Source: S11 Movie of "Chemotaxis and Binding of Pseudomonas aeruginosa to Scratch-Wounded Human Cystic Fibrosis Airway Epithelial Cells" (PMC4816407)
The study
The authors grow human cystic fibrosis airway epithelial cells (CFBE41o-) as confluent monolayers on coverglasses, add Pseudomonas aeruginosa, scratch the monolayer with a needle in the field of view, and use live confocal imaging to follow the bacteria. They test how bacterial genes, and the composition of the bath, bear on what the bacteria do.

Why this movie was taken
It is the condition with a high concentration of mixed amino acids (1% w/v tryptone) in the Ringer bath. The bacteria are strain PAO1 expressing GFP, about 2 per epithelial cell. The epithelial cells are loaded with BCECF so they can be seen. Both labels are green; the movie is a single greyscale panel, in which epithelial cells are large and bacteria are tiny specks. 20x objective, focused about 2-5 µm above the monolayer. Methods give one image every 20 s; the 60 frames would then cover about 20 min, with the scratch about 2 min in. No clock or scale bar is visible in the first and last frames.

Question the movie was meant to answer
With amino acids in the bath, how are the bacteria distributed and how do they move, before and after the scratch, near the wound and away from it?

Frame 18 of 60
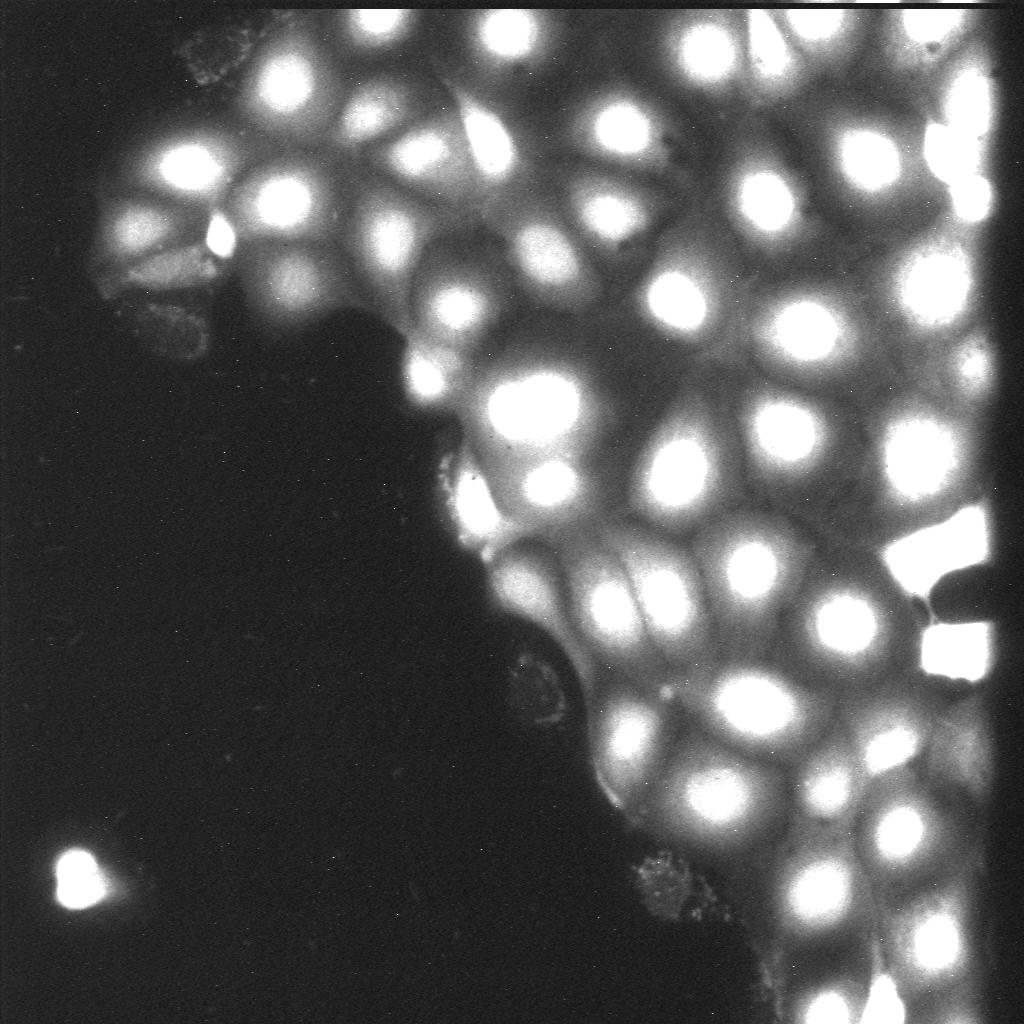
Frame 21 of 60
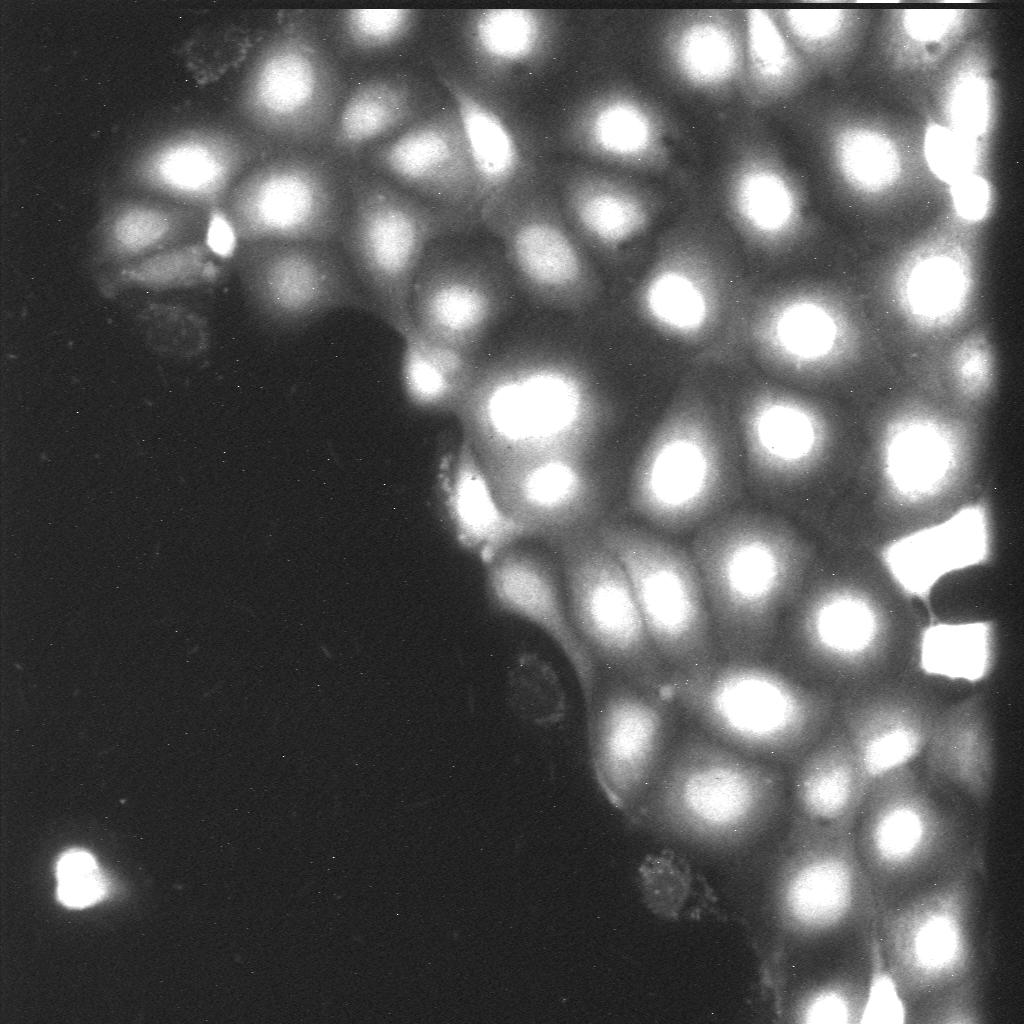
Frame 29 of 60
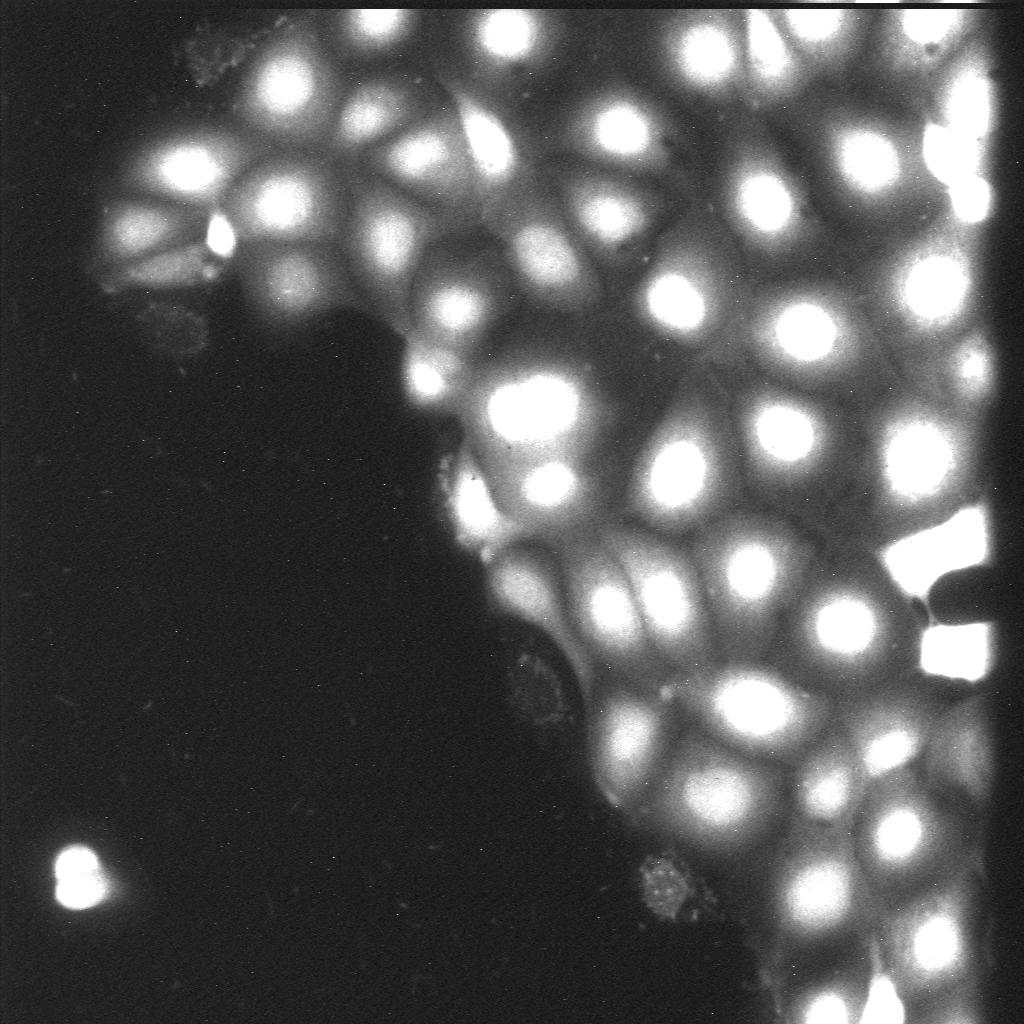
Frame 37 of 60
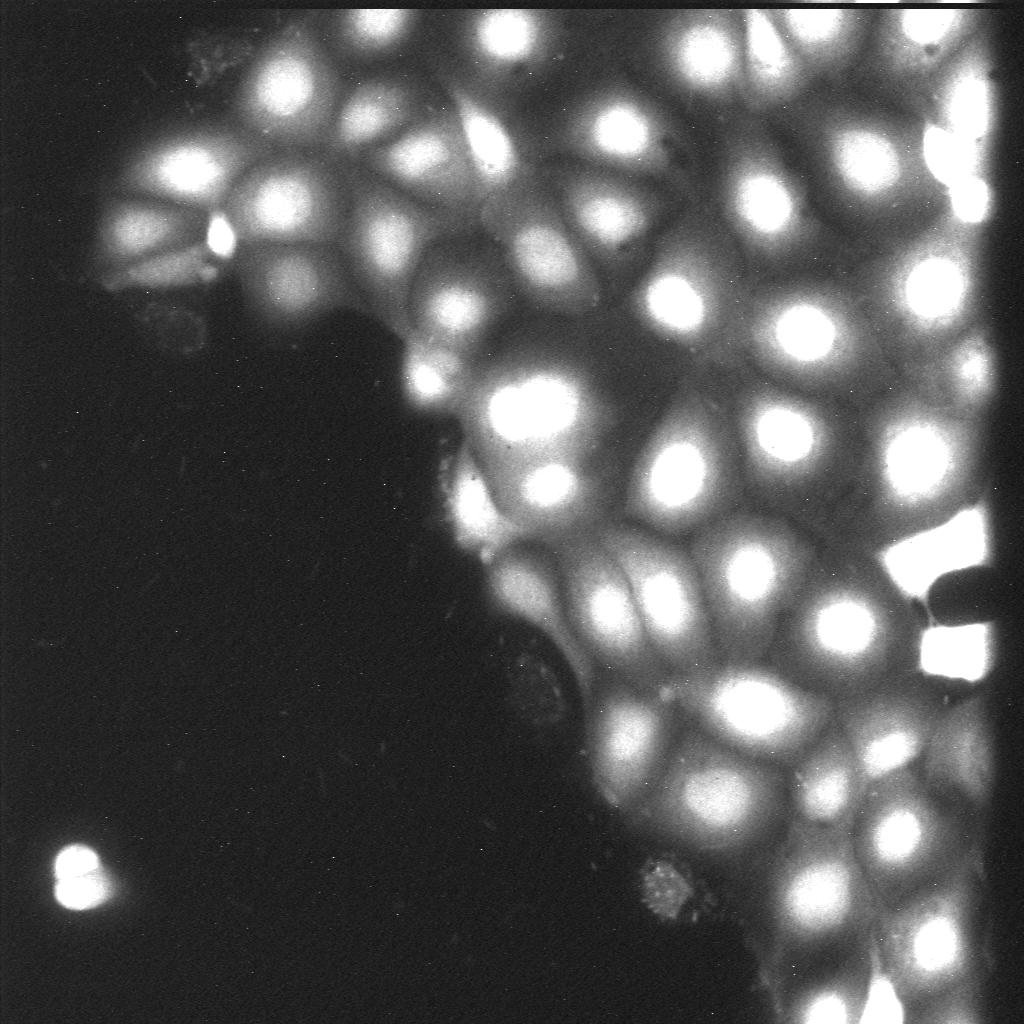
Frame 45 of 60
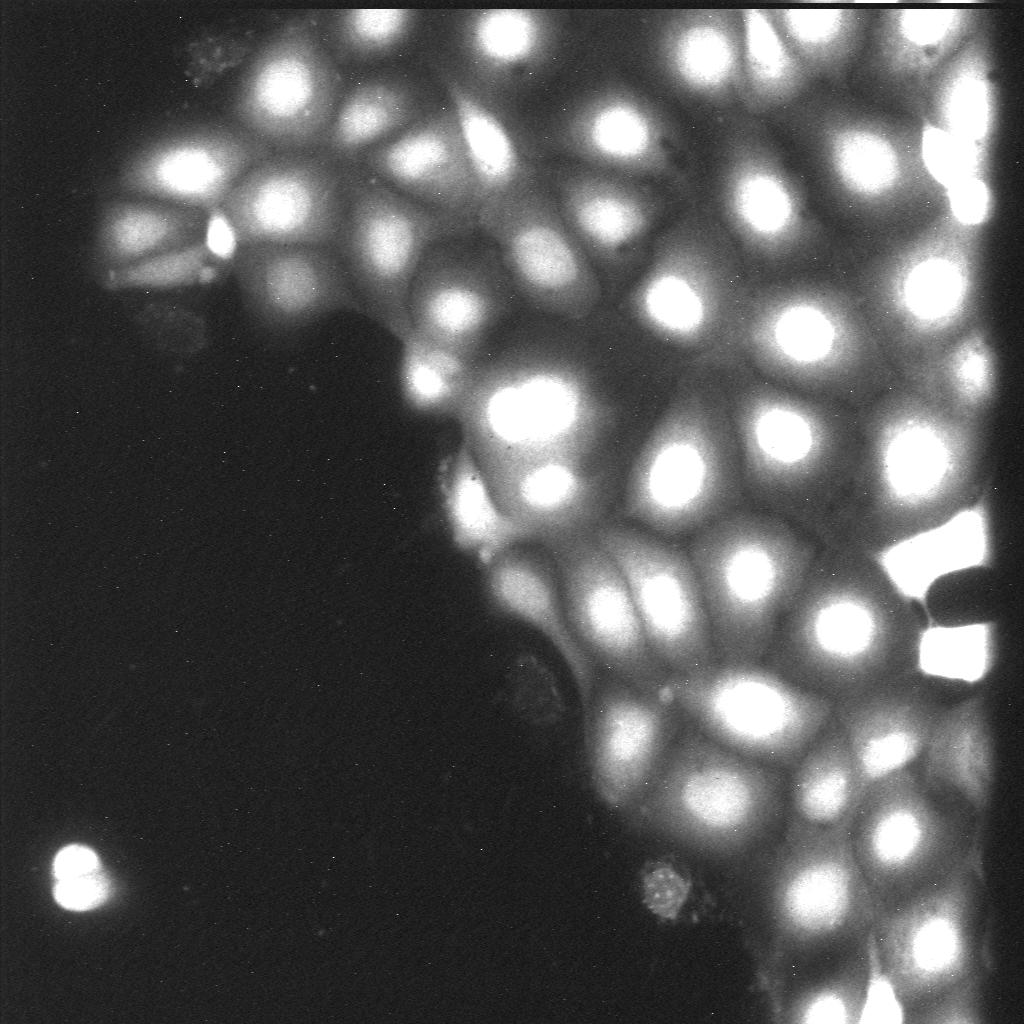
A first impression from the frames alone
A dead cell's dark centre fills, then compacts into a brightening body with fixed bright spots. Seen: after dye loss this ghost is a granular ring around a dark centre. Haze then fills the centre, and over minutes it becomes a smaller, brighter, round body whose discrete spots stay in much the same places, while intact cells slowly dim. Inference: a permeabilised nucleus is condensing and gaining fluorescence, perhaps from bound BCECF, released GFP or another bath fluorophore. Loss of dye followed by a delayed gain argues against simple draining, and fixed spots argue against swimming bacteria. It could be mistaken for bacterial colonisation of a dead cell in wound assays.

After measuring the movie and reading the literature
Some dead cells' nuclei shrink and light up
After a scratch kills cells at the wound edge, some emptied cells show a nucleus-like body that slowly gains green-channel signal and shrinks over about 15 minutes; this looks like ordinary dead-cell nuclear condensation with dye binding, but which dye is not known.

The cause cannot be tested in these files: there is no nuclear marker, second colour or z-stack for this experiment. What follows separates what is seen from what is inferred.

Seen. When the needle tears the monolayer, cells left at the edge lose their BCECF within a frame or two, leaving a granular ring around a dark centre. In the lowest such ghost of S11 that centre fills: signal over background goes from 10 at frame 11 to 111 at frame 59, unsaturated, with a steady void background. It shrinks from about 2700 px (frame 22) to 1650 (frame 58) while integrated signal rises from 131k to 161k. The internal spots keep their pattern (correlation 0.87-0.97 from frame 21, controls at most 0.26), unlike swimming bacteria. Two of four ghosts measured in S11 gain; two do not. That intact cells 'slowly dim' is not supported: they are level until about frame 51.

Repetition is uneven. In S7 (pH 8, captioned without tryptone) eleven traced bodies end at 173-255 from minima of 14-31, well above live cells. They were chosen because they ended bright, so this is not a rate. S6 has one or two mixed cases by eye. In S9 none of three measured ghosts gains, and S10 shows none by eye. So tryptone is not needed, and heavy swarming, as in S9, is not enough.

Inferred. The best account is ordinary death: a permeable nucleus condenses and binds a dye. Propidium iodide or a similar bath stain is the leading candidate, because S7 bodies outshine live cells and because 3 of 3 dead-cell bodies in S1 redden over the same period (Fig 1B). Evidence against it is real. Green values of those S1 bodies do not rise with the red, although the overlay and microscope may differ. The legends of Figs 4 and 6 do not name PI, and the green band at 535 nm should collect little of it. S9 and S10 lack the effect. Fig 4 also contradicts itself on whether S7 cells were labelled. I therefore give a bath dye about 45%, BCECF bound to chromatin about 25%, and leave the rest open. Rounding into focus may contribute.

The paper plots slow PI gain in dead nuclei (Fig 1) and shows the bright bodies in Fig 4B; I found no comment on their filling or shrinkage in the text I read. What remains new is small: a caution that some dead nuclei can look like bacterial clusters in a single green channel. Whether published counts were affected was not tested.

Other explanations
1) BCECF left in the cell's own ring, or from neighbours, binding condensed chromatin (about 25%). For: ring fades as the nucleus fills; no PI named. Against: regional total nearly doubles even from f7; S7 bodies exceed live cells; S9/S10 BCECF ghosts only fade.
2) GFP or another bacterial product entering dead nuclei (about 10%). For: S7 has very many bacteria. Against: S9 swarms without it; S11 has few bacteria.
3) Tryptone fluorescence (about 3%). Against: S7 is captioned without tryptone and is far stronger.
4) Bacteria colonising the ghost (under 3% in S11). Against: fixed pattern for over 40 frames plus diffuse fill. In S6 and S7 bacteria do lie on or beside such bodies.
5) Rounding up or rising into focus with constant content (about 12% as sole cause; probably contributes, not testable without z). For: it becomes rounder as it shrinks, and normalised texture falls before f31. Against: spots visible from f14-17, texture ratio constant while the mean rises after f31.
6) Gain or display change: excluded for S11 by steady void background after f7 and by ghosts in the same frames going the opposite way.
(Dye identities 1-3 and 'bath dye' compete with one another; the remainder is unknown.)

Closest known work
PMC4816407 (source; opened) is the nearest: same cells and wound, dead nuclei slowly take up PI in the red channel. PMC6980413 (opened, passages): dead Jurkat cells keep compact PI-positive nuclei; suspension cells, no wound or shrinkage course. PMC5007472 (search opening only, not opened): live PI staining of bacteria. PMC4802709 (not opened): live imaging of damaged plant cells with fluorescein diacetate and PI. PMC5509797 (not opened): membrane wounding and repair assay. What is left as new: only the description of green-channel filling with compaction in some ghosts of S11 and S7, of unknown dye. Five searches found no such description, which is weak evidence; pyknosis and dye uptake by dead nuclei are textbook knowledge.

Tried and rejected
Drift and intensity fluctuation: do not account for it. Ring redistribution alone: disfavoured, total rises. Tryptone-specific: rejected, S7 has it more strongly. Simple link to swarming: not supported, S9 swarms without it. PI bleed-through checked in S1 overlay: no green rise seen, which counts against PI. Half-maximum segmentation fails in S7 at early times (areas of thousands of px merge with background), so only later areas are used. Not done: S8 could not be opened (five-movie limit); S10 and S6 ghosts were judged by eye; dark ghosts in S7 were not counted.

